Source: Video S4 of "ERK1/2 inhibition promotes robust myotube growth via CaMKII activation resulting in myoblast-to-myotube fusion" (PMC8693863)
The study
The authors treat primary mouse myoblasts (muscle precursor cells) in culture with an ERK1/2 inhibitor (SCH772984, 1 µM), and test which signals control their differentiation and their fusion into multinucleated myotubes.

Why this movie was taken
It is a close-up from the live imaging of cells after ERK inhibition, made to look at where neighbouring cells meet. Retroviruses deliver two markers: farnesylated GFP, marking membranes (white), and DsRed, filling the cytoplasm (purple). Labelling differs between cells; in the wider recording it appears to come from, a DsRed-labelled binucleated myotube lies near a mononucleated myoblast with membrane GFP. There is one panel, apparently a single confocal focal plane (spinning disc, 60× objective). Frames are 2 min apart; the printed clock (hh:mm) runs from 00:00 to 01:20, and its zero is not stated relative to drug addition. The membrane channel was smoothed for display. Scale bar 10 µm.

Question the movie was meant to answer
How do the membrane and cytoplasmic markers of neighbouring cells change over time, and where in the cells do any changes happen?

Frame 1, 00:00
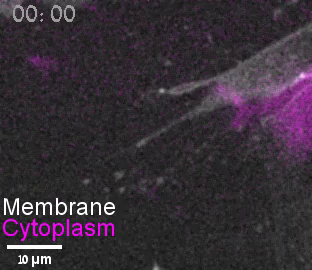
Two muscle-lineage cells lie pressed together here but still seem to keep their contents separate. Myoblasts normally leave the cell cycle, differentiate, adhere and fuse into multinucleated myotubes. Other work shows that fusion requires the membrane proteins myomaker and myomerger, along with actin remodelling at the contact. ERK1/2 signalling, driven by growth factors, tends to hold myoblasts in a proliferating state, so the inhibitor tests what its loss releases.

The two markers can separate the steps of fusion. Farnesylated GFP is anchored in the membrane and could spread laterally once the lipid layers join, whereas soluble DsRed should cross only through an open pore.

At this point the GFP-labelled cell, presumably the mononucleated myoblast, tapers into two slender processes, and its body shows almost no DsRed. The DsRed-filled neighbour, probably the binucleated myotube, lies along its flank, with a thin DsRed-positive extension reaching the base of the lower process. GFP is concentrated along their shared border, with one bright spot, which could be membrane folding, clustering or two overlapping membranes. The DsRed overlap at the extension could be one cell lying over the other, so it does not establish a cytoplasmic connection. Nothing yet shows that fusion has begun.

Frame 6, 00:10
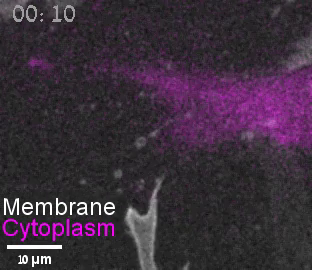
The two cells are parting along much of their contact rather than fusing. Within the first two minutes the GFP-labelled cell pulls its upper process back by about 14 µm, fast enough to suggest released adhesions and actomyosin contraction, and it then recedes along the DsRed cell's upper edge. Its lower process leaves a thin strand that becomes beaded and ring-like, probably a retraction fibre breaking into vesicles.

The DsRed cell advances into the vacated space at roughly 1–2 µm/min, sending out a tapering front, probably driven by actin. It gains no clear GFP outline, so neither lipid mixing nor cytoplasmic exchange is evident.

A second GFP-labelled cell moves in from below, spreads a broad ruffled sheet, then narrows and by 00:10 extends a slender process toward the DsRed cell, stopping a few micrometres short. My earlier assumption that the first GFP cell is the likely fusion partner is now weaker; this newcomer is another candidate.

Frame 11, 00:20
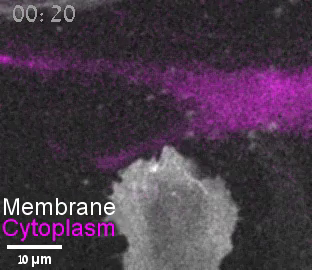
The newcomer and the DsRed cell have now reached each other, so a candidate fusion contact is forming. The newcomer's slender process shortens from 00:12 as a broad sheet spreads beside it, apparently from the same cell, and advances about 20 µm by 00:20. Roughly 2–3 µm/min suits a lamellipodium driven by branched actin; its ragged edge and bright ridge suggest ruffling.

The DsRed cell meanwhile forks. One arm lengthens out of view, while the other grows toward the newcomer until about 00:16, roughly along the old GFP strand, perhaps guided by that residue. By 00:20 it lies against the newcomer's front, near a new bright GFP spot. That spot could be folded or clustered membrane at an adhesion, or just a ruffle.

Close apposition is not yet fusion: the DsRed cell gains no GFP outline, and the newcomer shows no diffuse DsRed rise. Its faint DsRed specks appear before contact, so they do not indicate a pore.

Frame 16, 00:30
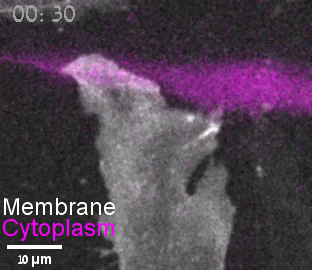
The newcomer has moved from touching the DsRed cell to overlapping it, so the contact is now extensive, but the two cells still appear unfused. The DsRed cell first loses its lower arm: it shortens by 00:22, leaves only a trace at the newcomer's edge at 00:24 and is gone by 00:26, probably retracted. The newcomer then pushes a lobe forward about 7 µm between 00:26 and 00:28, faster than before, and it reaches and spreads along the DsRed cell's slender upper extension.

GFP and DsRed coincide only in that strip. DsRed stops sharply where the newcomer's body begins, and GFP does not run along the neighbour beyond the lobe's edge. A freely diffusing lipid-anchored protein should travel several micrometres within minutes, so one cell lying over the other explains this better than lipid mixing or a pore.

At the second contact, the newcomer makes fine protrusions at 00:26 and keeps a bright GFP ridge through 00:30, probably folded, actin-supported membrane. That is a possible fusion site, but not yet evidence of one.

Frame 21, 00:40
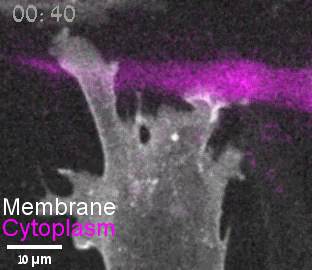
The newcomer is now probing the DsRed cell at several points, and the second contact has become a firmer fusion candidate. Its first lobe carries on across the slender extension and by 00:40 emerges about 6 µm beyond it. DsRed remains confined to the crossing strip and enters neither the emerged tip nor the arm behind it, which strengthens the case for overlap without a pore.

Between 00:34 and 00:36 the newcomer's front splits. The lobe's stalk narrows to a smooth-edged arm, probably under contractile tension, while a fine process bridges the cleft and the cleft's base is enclosed as a shrinking hole.

At the second contact, the GFP ridge lengthens along the newcomer's edge, meets the DsRed cell by 00:38 and flares into a foot along its border by 00:40, suggesting adhesion and actin-driven spreading. A thin GFP line runs a few micrometres further along that border: either a fine protrusion or the earliest lipid mixing. The bright GFP spot drifts inward from the edge, so it is probably internalised membrane rather than a fusion site.

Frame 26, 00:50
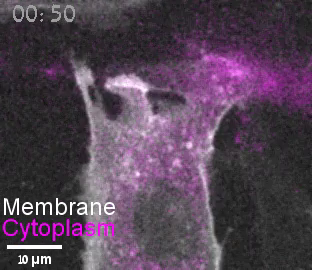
The newcomer and the DsRed cell have now fused: their cytoplasm becomes continuous between 00:48 and 00:50, at the second contact. From 00:44 GFP extends from the foot into the DsRed territory, and by 00:48 the overlap spans roughly 10 µm. GFP stays within that patch and labels neither the donor's slender extension nor its border beyond, so an overlying or invading protrusion explains it better than lipid mixing. In regenerating mouse muscle, branched actin drives invasive protrusions that promote fusion (PMC12854672); actin is not labelled here. DsRed still stops at a sharp GFP-lined border at 00:48, so there is no sign of an open pore.

By 00:50 that border has gone, and a fainter GFP arc marks the far limit of the former overlap. A neck about 9 µm wide joins the cells, and DsRed reaches through the newcomer's body for tens of micrometres, sparing an oval that is probably its nucleus. Free diffusion could do this within two minutes, so a pore probably opened and widened between frames, or several merged. DsRed falls by about a third in the donor near the neck, as dilution predicts, though focus may contribute.

The first lobe frays and draws back about 3 µm, supporting mere overlap there, while a fresh GFP-rich lobe spreads beside it across the donor's extension. That extension largely loses DsRed, probably by drainage or retraction, leaving a spot near its outer end.

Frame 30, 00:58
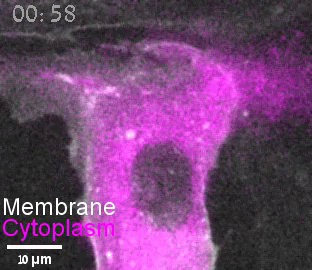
The fused cell is still equalising its contents, and its membranes now mix as well. DsRed climbs steadily in the newcomer's cytoplasm through 00:58, becoming strongest in its thick body beyond the nucleus. A wider recording of these same cells shows the source: the donor's thick body, outside this view, keeps a steady DsRed level before fusion and loses about a third of it by 00:58. A large reservoir, perhaps behind a restricted opening, therefore sustains the rise.

From 00:52 the thin outer remnant of the donor's slender extension, still carrying a DsRed spot, becomes GFP-positive and brightens through 00:56. It had no GFP before fusion and lies beyond the newcomer's arm, so GFP has probably spread in the joined membrane; a new fine protrusion along it is less likely.

The newcomer's nucleus stays DsRed-poor, as expected if tetrameric DsRed is too big for nuclear pores, and moves about 6 µm toward the fusion site, perhaps pulled by microtubule motors or carried by cytoplasmic flow.

The newcomer's front also reorganises. Its gaps close by 00:54, the left arm joins it, and a thin, DsRed-poor sheet spreads sideways by 00:58. A GFP-lined arc persists beside the donor; it may be residual or overlapping membrane, with the opening partly out of focus.

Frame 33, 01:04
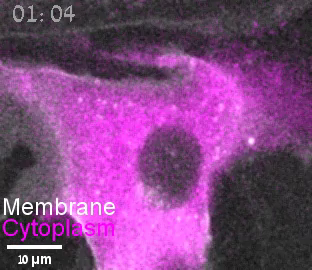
The fused cell is now remodelling into one continuous body, as cytoplasm fills protrusions that were mostly membrane sheet. DsRed spreads through the newcomer's front and, by 01:04, along its left arm, while the DsRed-rich body widens about 5 µm. Beside it, a DsRed-poor sheet keeps spreading, probably a lamellipodium too thin to hold much cytoplasm. Between the arms, the leading edge retreats into a smooth, concave cleft, suggesting tension.

At the junction, the corner between newcomer and donor fills in by several micrometres. The GFP arc becomes fainter and hazier, with weak GFP beyond it, which fits an expanding opening and membrane mixing, although an overlying sheet or focus change could look similar. In the wider recording a GFP line strengthens along the lower border of the donor's main body during these minutes, which favours membrane mixing, though a neighbouring GFP cell lies close to part of it.

The donor arm in view stays dimmer than the recipient, but it is only the thin, partly out-of-focus link. The donor's thick body beyond it has by now fallen to about the newcomer's level in the wider recording, so exchange of DsRed is nearly complete.

The nucleus rounds up and moves another 3 µm or so frontward, still excluding DsRed. A GFP-rich patch, perhaps Golgi, stays at its rear.

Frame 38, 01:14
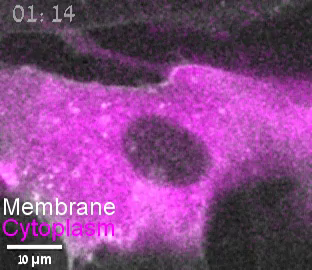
The two cells now behave as one syncytium: the opening has widened until no boundary is visible between newcomer and donor. The GFP arc fades from 01:06 and is gone by about 01:10, and the donor side brightens until DsRed is nearly even across the old junction. GFP rises there too, so cytoplasm and membrane of the joined body are probably spreading into the thin link and thickening it. The wider recording adds a second contributor: a DsRed-rich oval inside the donor, probably one of its nuclei, moves about 9 µm toward the junction between 01:06 and 01:14 and lies just outside this view.

A GFP rim wraps the rounded shoulder at the former fusion corner by 01:10, and pale signal spreads into the donor. In the wider recording a thin GFP line now follows the donor's lower border for tens of micrometres, including where no other cell touches it. That border lacked GFP before fusion, so this is good evidence that the membranes have mixed.

The body also changes shape. Cytoplasm fills the formerly DsRed-poor lateral sheet, carrying a vesicle-rich mass about 9 µm outward in 8 minutes, while from 01:10 the rear pulls in, leaving GFP-positive remnants, probably by actomyosin contraction. The newcomer's nucleus elongates and tilts obliquely, still excluding DsRed, probably reoriented by cytoskeletal forces. The GFP patch at its rear fades, so its Golgi identity remains unproven.

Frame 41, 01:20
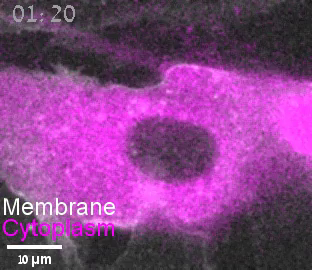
The syncytium is now compacting around its shared cytoplasm and gathering its nuclei, and the old junction is broadening into a smooth body. The former newcomer's rear keeps pulling in, leaving GFP-positive strands, while cytoplasm fills several micrometres of the notch between rear and donor. Actomyosin contraction displacing cytoplasm forward would explain both, though local spreading could help. The newcomer's nucleus turns from oblique to nearly level and shifts about 1 µm toward the donor, still excluding DsRed, so forces on it persist. Fine GFP-positive protrusions sprout along the front edge by 01:20, probably actin-driven.

From 01:16 a very DsRed-rich, sharply bounded mass enters from the donor side, advancing at roughly 1 µm/min. In the wider recording it is an oval the size of a nucleus, with darker nucleolus-like spots, carried inside the donor. It is therefore probably a donor nucleus entering the shared cytoplasm; a brightly labelled separate cell lies well away. Why it holds DsRed that the newcomer's nucleus excludes is unclear; DsRed trapped when its envelope re-formed after division is one guess. A nuclear boundary explains how so sharp an edge survives in freely mixing cytoplasm. Microtubule motors, contraction or flow could move it.

No boundary re-forms at the junction, and the GFP line along the donor's border keeps strengthening in the wider recording, so cytoplasmic and membrane union both appear stable.

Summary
Myoblast fusion requires two cells to adhere, merge their membranes and open a pore; elsewhere this depends on myomaker, myomerger and actin, with myomerger driving the step from hemifusion to a pore (PMC7820291). Farnesylated GFP can report lipid mixing, and soluble DsRed cytoplasmic continuity. The first GFP-labelled cell withdraws from the DsRed cell by 00:10 without visible exchange. A second GFP-labelled cell, the newcomer, spreads up to the DsRed cell by 00:20. Its first lobe crosses the DsRed cell's slender extension from about 00:28 without detectable exchange there. A second contact firms into a GFP-rich foot at 00:38–00:40, and GFP reaches over DsRed territory from 00:44. Between 00:48 and 00:50 DsRed enters the newcomer's cytoplasm, sparing its nucleus, so a pore has probably opened. From 00:52 GFP appears on donor membrane. DsRed levels out, the GFP arc at the junction fades by about 01:10, and the joined body broadens and compacts while a DsRed-rich donor nucleus moves in. No boundary re-forms by 01:20. A wider recording of the same cells matches frame for frame but prints 5-minute steps, so absolute rates and durations are uncertain. One event without an untreated control cannot show that ERK inhibition caused this.

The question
Largely. The cytoplasmic change is clear: DsRed, confined to the donor at 00:48, enters the newcomer by 00:50 through the second contact. It rises for about ten minutes while the donor's thick body, seen in the wider recording, loses about a third. The membrane change follows: GFP labels the remnant of the donor's slender extension from 00:52 and, in the wider recording, lines the donor's lower border for tens of micrometres by 01:14, where it was absent before fusion. The GFP overlap at 00:44–00:48 stays local, so it is better read as a protrusion than as lipid mixing before the pore. Spread of GFP is thus first detected after content transfer, but two-minute frames and slower spread in membrane cannot exclude a brief earlier hemifusion. The junctional arc clears by about 01:10.

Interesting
1. The very DsRed-rich mass that enters at 01:16 is probably a donor nucleus. In the wider recording this oval is nearly still before fusion, then moves about 20 µm or more toward the newcomer's nucleus, and their separation falls from roughly 50 to 30 µm by 01:20. Its identity is likely; the reason it holds DsRed is a guess. A nuclear marker and a nuclear-envelope reporter would test both.

2. The newcomer's nucleus moves roughly 9 µm toward the junction by 01:04, then elongates and turns. Motors, flow or contraction could drive it and the donor nucleus alike. The movement is fairly certain, the mechanism a guess. Nuclear and microtubule markers, with acute dynein or myosin inhibition after fusion, would test this.

3. The newcomer's two contacts behave differently: the first lobe overlaps the extension for about 20 minutes without detectable exchange, whereas the GFP-rich foot precedes DsRed transfer by about 10 minutes. Fusion competence may be local. Confidence is low from one event. Live actin and tagged myomaker, imaged in 3D across many contacts, would test it.

